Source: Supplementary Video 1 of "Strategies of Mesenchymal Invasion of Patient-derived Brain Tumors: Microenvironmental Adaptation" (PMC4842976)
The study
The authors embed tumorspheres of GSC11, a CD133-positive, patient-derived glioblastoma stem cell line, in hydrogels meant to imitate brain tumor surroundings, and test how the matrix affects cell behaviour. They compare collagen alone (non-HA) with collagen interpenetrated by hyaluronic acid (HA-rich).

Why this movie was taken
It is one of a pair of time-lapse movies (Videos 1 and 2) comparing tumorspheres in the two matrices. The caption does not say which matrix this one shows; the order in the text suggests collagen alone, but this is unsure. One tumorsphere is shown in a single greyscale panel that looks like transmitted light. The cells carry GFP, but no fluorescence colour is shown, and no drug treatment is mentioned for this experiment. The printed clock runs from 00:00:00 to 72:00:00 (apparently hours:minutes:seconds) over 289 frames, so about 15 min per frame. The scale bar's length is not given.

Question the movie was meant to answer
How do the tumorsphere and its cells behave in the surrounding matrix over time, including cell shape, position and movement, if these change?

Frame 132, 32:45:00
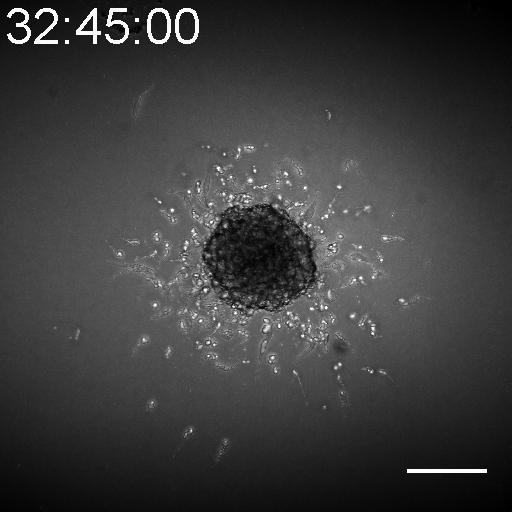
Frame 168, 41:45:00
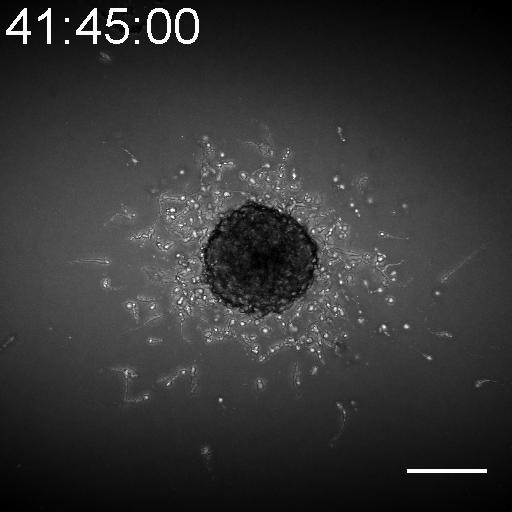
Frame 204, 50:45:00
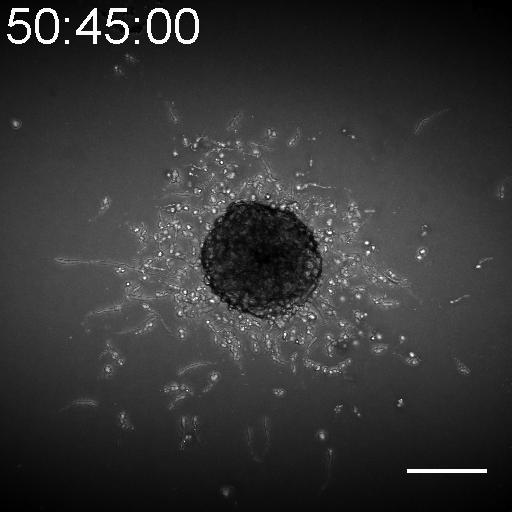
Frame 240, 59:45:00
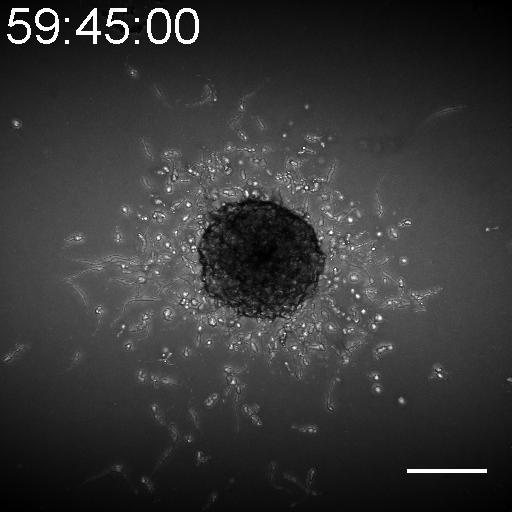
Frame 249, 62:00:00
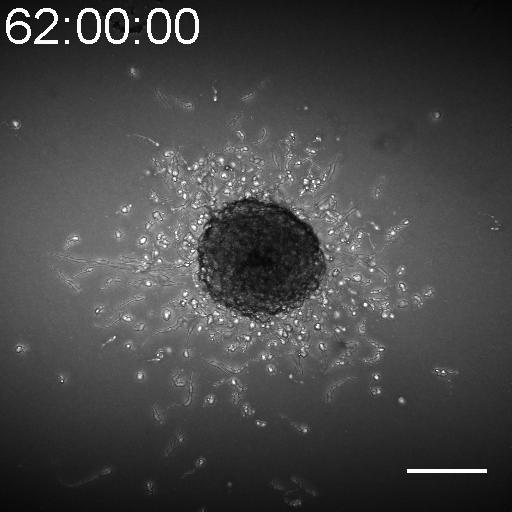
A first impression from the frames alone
One invasion corridor appears to be reused for about 40 hours, long before the strands were noted. Seen: a long radial process or slender cell lies on nearly the same line, just below the core's mid-height, at 32:45, 34:45, 37:00, 41:00 to 43:00, 45:15, 47:15, 49:15 to 51:15, 61:30 to 63:45 and 65:45. Elongated cells lie farther out on about the same line at 69:45 and 72:00. A shorter process sits on this flank, slightly off the line, from 18:30 to 24:30. The notes recognised shared routes only around 61:00 and 70:15. Known from other work: tumour cells can align collagen or leave proteolytic tracks that later cells follow. Inference: the gel, not any one cell, may hold the memory of this path, set early by one pioneer. A single very long, anchored cell could also explain the earlier half.

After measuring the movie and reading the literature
Brain-tumour cells share one gel lane both ways
Beside one brain-tumour sphere, a slender cell moved out along a straight line, a second cell entered that line within about an hour, and slender cells later drew back and extended again along much of it, but this was seen in one lane only and its cause was not tested.

The decisive tests were not available: collagen was not imaged, nothing was inhibited, and I did not count how many vacated paths stay empty. What follows is one lane beside one sphere.

Glioblastoma cells leaving this sphere mostly scatter individually. On the left flank, one straight radial lane was used repeatedly. No line is visible there before cells arrive. From about frame 138 a slender cell reaches out along it, holding its row to within a pixel at two positions. At frames 166-168 its rear detaches and the whole cell moves outward. Part of the stretch behind it drops to background texture at frames 169-172, so this is not one long anchored process. Within about an hour a second slender cell enters that gap; at the one position where the trace holds, the two lines agree within 1-2 pixels. The cells later meet. Between frames 200 and 222 the outer tip draws back on the same row, and from about frame 224 at least two slender cells extend outward again. The count is one handover, one return, one re-extension.

Some measurements go against a strong reading. This angle is occupied in 82% of frames at 130-180 px, more than shuffles give at any angle, but the excess weakens at 120-165 px and is absent at 95-130 px. Another angle, 150 degrees, scores similarly and looks like one slow cell. Part of the re-extension runs 7-8 px off the line, the far end was not clearly refilled on it, and the vacancies are brief. Video 2 gave no matching lane in the sectors inspected (0 of 1 movie).

I favour contact guidance by the gel, but that is inference. A pre-existing fibre is possible, and so is contact following or pulling between cells, which mostly touched. Saying that the gel stores the path for 40 hours goes beyond the evidence.

The source paper uses the movies only to compare overall invasion; the text read, Figs 2 and 3, Fig S4 and the supplement text do not mention shared lanes. Figs 1 and 4 were not opened; their captions describe other experiments. Following of pioneer paths by glioma cells is already described, as are self-reinforcing alignment and retracing on printed lines. What remains as new is one example of handover followed by return in a 3D gel. It is a new case of a known kind. Reflectance imaging over many vacated lanes, with and without protease or myosin inhibition, would decide.

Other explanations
1) One long anchored cell: excluded as the whole explanation (detachment and gap); may hold for about frames 138-166. Under 5% overall.
2) Cell-to-cell following or pulling (chain, thin tethers): second cell reaches the first by about frames 190-204 and the return could be a pull by it. Gap at background at frames 169-172 speaks against, thin tethers not excluded. About 20%.
3) Pre-existing fibre, seam or plane: nothing visible before, but fibres do not show in this light. About 25% (a form of gel guidance, so it overlaps the main explanation).
4) Radial outgrowth bias plus chance: tips growing straight out stay near a radial line; occupancy excess is strong only at 130-180 px and absent at 95-130 px; lane chosen after viewing, though p was corrected over angles. About 15%.
5) Imaging artefact: core centre y stays 253-256; its x moves about 11 px along the lane as the core grows; focus and brightness jump between frames, which cannot create moving cells. Under 3%.

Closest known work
NEAREST, opened: PMC3245298. A glioblastoma invasion model that states, citing 2001 spheroid work, that cells follow paths of degraded matrix made by pioneers. Same: pioneers and followers, sphere in gel. Differs: model of outward chains; passages read do not mention return.
PMC8956187, opened: HT-1080 cells leaving spheroids in collagen align fibres and reinforce their own direction; no second user, persistence over 4 h.
PMC8257581, opened: cells on printed lines run back and forth over long-lived footprints; mostly MDCK, 1D/2D.
Abstracts only: PMC8115695 (back-and-forth motion in mammary organoid branches remodels collagen plastically), PMC9110550 and PMC10980809 (engineered channels or interfaces).
Left as new: one example of handover followed by inward return along the same lane by glioblastoma cells in 3D gel.

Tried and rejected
Occupancy as proof of reuse: rejected, since 150 deg scores as high with what looks like one slow cell. Automatic line tracing at x=110-140: mostly confounded by neighbours. Video 2 maxima as replicates: rejected where inspected. A visible empty track at x45-75 after withdrawal: not found. Reuse of the whole line to 72 h: rejected, outer late cells are 5-14 px off. First ridge script failed on a library argument, rewritten. Not run: cell tracks in all sectors to count vacated lanes that are or are not refilled, which the reuse claim needs.

